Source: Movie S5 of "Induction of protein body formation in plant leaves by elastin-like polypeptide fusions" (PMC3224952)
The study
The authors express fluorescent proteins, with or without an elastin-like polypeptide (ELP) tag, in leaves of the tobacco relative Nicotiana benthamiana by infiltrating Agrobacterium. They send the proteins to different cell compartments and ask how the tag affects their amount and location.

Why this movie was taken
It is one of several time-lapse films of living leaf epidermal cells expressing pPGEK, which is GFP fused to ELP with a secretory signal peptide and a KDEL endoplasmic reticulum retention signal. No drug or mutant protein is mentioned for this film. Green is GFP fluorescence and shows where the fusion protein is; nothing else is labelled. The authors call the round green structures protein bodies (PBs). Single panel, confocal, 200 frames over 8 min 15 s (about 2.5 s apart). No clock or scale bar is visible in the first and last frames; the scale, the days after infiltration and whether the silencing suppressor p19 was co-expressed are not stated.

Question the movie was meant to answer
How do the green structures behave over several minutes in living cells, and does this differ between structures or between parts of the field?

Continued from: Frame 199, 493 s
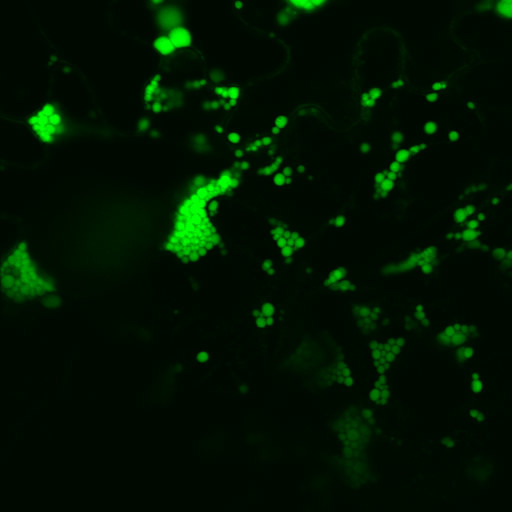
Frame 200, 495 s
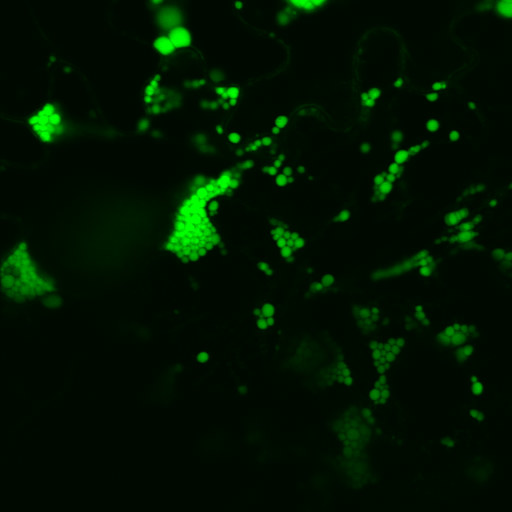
The streaming cytoplasm is still delivering in pulses when the film stops. At the old jam, the two converged groups come apart within this single interval: one large protein body rounds out, smaller ones string inward beside it, and the rest dim, probably leaving focus. Behind them, the train's tip runs farther inward while the large body at its rear barely shifts, again suggesting separate drive or drag. The edge load draws out into roughly parallel files, as if pulled along neighbouring strands.

The train's front now looks like a smooth rod, but I would not call it fusion. A similarly merged-looking curved row near the main dense cluster's arm resolves into separate bodies over the same 2.5 s, so crowding, depth or motion during scanning can hide outlines. The main dense core and Y-shaped cluster hold, so mobility remains a property of local cytoplasm to the end.

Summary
These epidermal cells hold GFP-ELP-KDEL in protein bodies, probably condensates within the ER, which the cytoplasm carries along narrow paths by what is presumably actin-myosin streaming. Traffic was pulsed and local. Bodies queued into a packed arc by 72 s, then separated inside the looped cytoplasm by 90-99 s. From about 104 s the loop also lost bodies, first singly, then in bursts between about 167 and 259 s, along an oblique path where they slowed and turned onto a steeper line. From 279 s, loads entering at the field edge repeatedly jammed and cleared: a long train by 291-311 s, a compact clump by 396 s and a bunch by 425 s. Others passed the same place with little or no slowing, near 438 and 473 s. Neighbouring bodies often moved at different speeds or in opposite directions.

The dense clusters kept their places but remodelled slowly. The Y-shaped cluster's arms filled in by about 72-99 s, its stem thinned, parted by about 286 s and rejoined by 328 s. The main cluster put out an arm from about 251 s that became a curved extension by the end. I saw no clear fusion.

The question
The movie answers this clearly for behaviour, but only partly for cause. Protein bodies are mobile, and mobility differs strongly between bodies and regions. Scattered bodies regroup while the largest bodies and dense cores stay in place throughout, excluding whole-leaf drift. Size alone does not set mobility: a large body still until about 157 s then moved off. Individual bodies cannot be followed through every gap or focal change. Actin, membranes and nuclei are unlabelled and no inhibitor was used here. In companion films of the same fusion, bodies keep their places with latrunculin B or a myosin XI-K tail, so actin and myosin are the likely drivers; tethers and cell identity remain inferred.

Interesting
1. Contact without coalescence. The two largest bodies touch from 0 to 495 s, flattened against each other, yet stay distinct, and packed trains separate again. A gel-like content is unlikely: in a companion film, bleaching a spot dims a whole large body evenly. Separate outlines also do not mean isolation. Bleached bodies in another companion film regain signal, and other work finds an ER membrane around each body, continuous with the ER, and exchange of contents through it [PMC4876836]. The membrane between neighbours is the likelier barrier. An ER-membrane marker imaged in the largest pair would test it.

2. A recurring but conditional jam site. Loads slow at nearly the same place around 396 and 425 s, but others cross it freely. Crowding ahead, a junction or a zone of weak motor drive could explain this. I am fairly sure of both behaviours, unsure of the cause. Imaging labelled actin in 3D with the bodies would test it.

3. Anchored clusters with mobile margins. Cores stay while edges rearrange, and one travelling body stopped at a small cluster by about 415 s, perhaps because clusters are slowly exchanging reservoirs. A companion depth series shows such bodies packed around a dark, nucleus-sized space, but no nucleus is identified here. Retention is clear; exchange and location are tentative. Photoconvertible fusion protein and a nuclear marker would test both.

